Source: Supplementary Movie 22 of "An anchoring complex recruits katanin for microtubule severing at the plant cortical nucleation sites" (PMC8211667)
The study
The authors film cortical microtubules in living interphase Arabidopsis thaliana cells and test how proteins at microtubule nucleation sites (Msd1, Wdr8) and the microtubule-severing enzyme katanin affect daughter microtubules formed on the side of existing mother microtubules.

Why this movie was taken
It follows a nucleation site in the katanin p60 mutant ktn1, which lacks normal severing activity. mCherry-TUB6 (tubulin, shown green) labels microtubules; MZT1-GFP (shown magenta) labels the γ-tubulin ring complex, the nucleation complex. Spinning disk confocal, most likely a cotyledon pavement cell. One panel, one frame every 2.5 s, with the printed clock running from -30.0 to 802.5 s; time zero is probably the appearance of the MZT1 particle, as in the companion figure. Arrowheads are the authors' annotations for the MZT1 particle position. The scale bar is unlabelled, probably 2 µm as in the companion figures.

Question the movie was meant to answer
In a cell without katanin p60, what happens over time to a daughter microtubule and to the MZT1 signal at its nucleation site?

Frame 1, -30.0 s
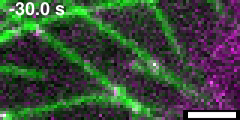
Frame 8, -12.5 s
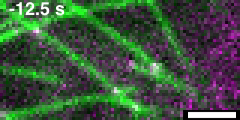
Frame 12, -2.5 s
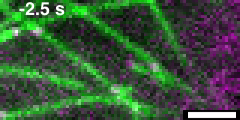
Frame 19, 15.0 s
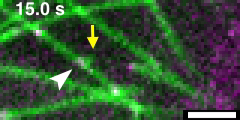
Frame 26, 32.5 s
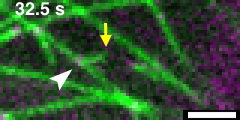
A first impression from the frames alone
One spot on the mother is repeatedly occupied by MZT1 over about 13 minutes. Seen: MZT1 sits here at -30 to 17.5 s, when this is a junction with another microtubule. That microtubule is later lost, yet MZT1 is seen again within about one camera pixel of the same place at about 330-350 s, 540 s and 730-770 s, with views in between (e.g. 175-287 s and 467-497 s) lacking a clear spot there. No resolved side branch follows the later occupations. My notes treated these as separate unproductive dockings; their shared position suggests a memory of the site. Established: complexes dock on lattice with the help of recruiting factors. Inference: a persistent recruiter, a lattice defect, a cortical anchor, or the buried minus end of a second parallel microtubule could keep attracting or holding a complex. Other dockings 0.4-0.6 µm away show that the mother is not restricted to this one position.

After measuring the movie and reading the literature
Nucleation complexes revisit one microtubule spot
On one plant microtubule filmed for almost 14 minutes, 3 of 7 clear later landings of particles marking the complex that starts new microtubules fell within about a tenth of a micrometre of a spot an earlier particle had left; whether this is chance or a lasting mark is not tested.

Cortical microtubules in plants are often started by γ-tubulin complexes that land on an older microtubule. Many leave without making a daughter. The question is whether, on one mother in a katanin mutant, complexes come back to the same place. The tests that would decide why, a survey of many mothers and imaging of candidate recruiters, could not be run.

Returns do occur. A kymograph shows MZT1 about 1.85 µm below the tracked site until 27.5 s, then again at 240-247, 315-350, 535-542 and about 705-770 s, with weak blips at 570 and 665 s. So 3 of 7 strong later dockings, or 6 of 10 with brief ones, lie within ±0.06 µm along the axis. Before the 240 and 315 s visits the signal was at lattice level (-3.7±1.2 and -3.0±1.4, against 61 occupied) while other particles stayed visible. Later gaps are less clean (up to +11±3), so full loss is less certain there.

The exact address is weaker than it looks. In two dimensions the fits spread by up to about 0.12 µm, more than fit error, and the distance to the tracked site varies by 0.19 µm. Other strong dockings fell at 3.60, 3.78, 4.28 and 4.47 µm. Against a uniform 2.9 µm lattice the strong coincidences have p=0.002; within the busy 0.9 µm, p=0.055, or 7e-4 with brief visits. These tests are post hoc on one mother. A preferred stretch is supported for this mother; memory of a point is not established.

The cause is untested. A full hidden second microtubule is disfavoured, since tubulin downstream is 1.03-1.33 times upstream and does not follow occupancy, but the ratio depends on background choice. The 315-350 s visit coincides with a short tubulin excess, possibly a failed parallel daughter. No visit gave a resolved lasting branch.

One of five other movies, wild-type Movie 11, has two clean near-returns, 0.1 and 0.16-0.24 µm apart. This suggests katanin loss is not needed. Movies 12, 21 and 23 have none, including the longer ktn1 Movie 21; Movie 10 gives weak candidates.

The source paper counts unproductive dockings in Fig. 2b and plots this movie in Supplementary Fig. 6 along the daughter. I found no account of repeat positions there or in the open literature searched. Key older papers were not read. What is new is small: near-returns on one mother, with a wild-type parallel and no known cause.

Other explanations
(a) Chance clustering within a stretch where docking is frequent, no mark at a point: about 30%. For: four strong neighbouring dockings, p=0.055 for strong events, one mother chosen after seeing it, no repeat in ktn1 Movie 21. Against: 6 of 10 when brief visits count (p=7e-4), though these depend on weak detections.
(b) Buried minus end of a second parallel microtubule: about 12%. For: tubulin at 4.3-4.8 µm is 1.03-1.33 times that at 2.9-3.4 µm, about 1.3 in several windows from 510 to 700 s. Against: a full second filament beside a single mother predicts about twofold, and the step does not follow occupancy. The ratio is sensitive to background choice (a check gave 1.5-1.9), and the mother was not shown to be single.
(c) One complex that never left but dimmed or left focus: about 4% for the early gaps, less easily excluded after 360 s where small positive signal appears. Against: early gaps at lattice level while neighbours stay lit.
(d) Bleed-through, drift, compression or debris: about 4%. Against: the bright 4.47 docking has no tubulin bump, positions hold in the image frame, and the same detection finds the tracked site and its loss.
(e) A consequence of katanin loss: not supported, as wild-type Movie 11 has near-returns, but rates were not compared.

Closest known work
Nearest, opened: PMC8211667 (source). Same: MZT1 docks on mothers and often leaves without nucleating. Left as new: near-returns to one position on one mother.
PMC12425394 (opened at passages): simulations in which complexes appear, reach the lattice and nucleate or dissociate, citing Nakamura 2010 and Jacobs 2022; local density decides location, with no site memory in the passages read.
PMC10095862 (opened at passages): review; complexes recycle through a cytoplasmic pool; no return to one address in the passages read.
Not opened, openings seen only: PMC6959992 (TPX2 can recruit γ-TuRC and augmin in vitro, a possible recruiter), PMC3212562 (distinct γ-tubulin complex sites on new cell edges), PMC7280784 (CLASP and lattice repair).
Nakamura 2010, Chan 2009 and Jacobs 2022 were not read and may describe repeat sites.

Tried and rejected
The first tubulin step used background on the daughter's side and gave ratios of 1.5-1.9; repeated with lower-side background. The first event detection had a filter bug and found nothing; fixed in a check, where it recovers the tracked particles. Raw return counts in a check exceed the null in several movies, but many are threshold fragments of persistent or edge particles, as gap traces show, so they are not evidence. The a check detector missed the brief visits and merged the 677-772 s dockings in this movie; those rest on checks. Eight literature searches.

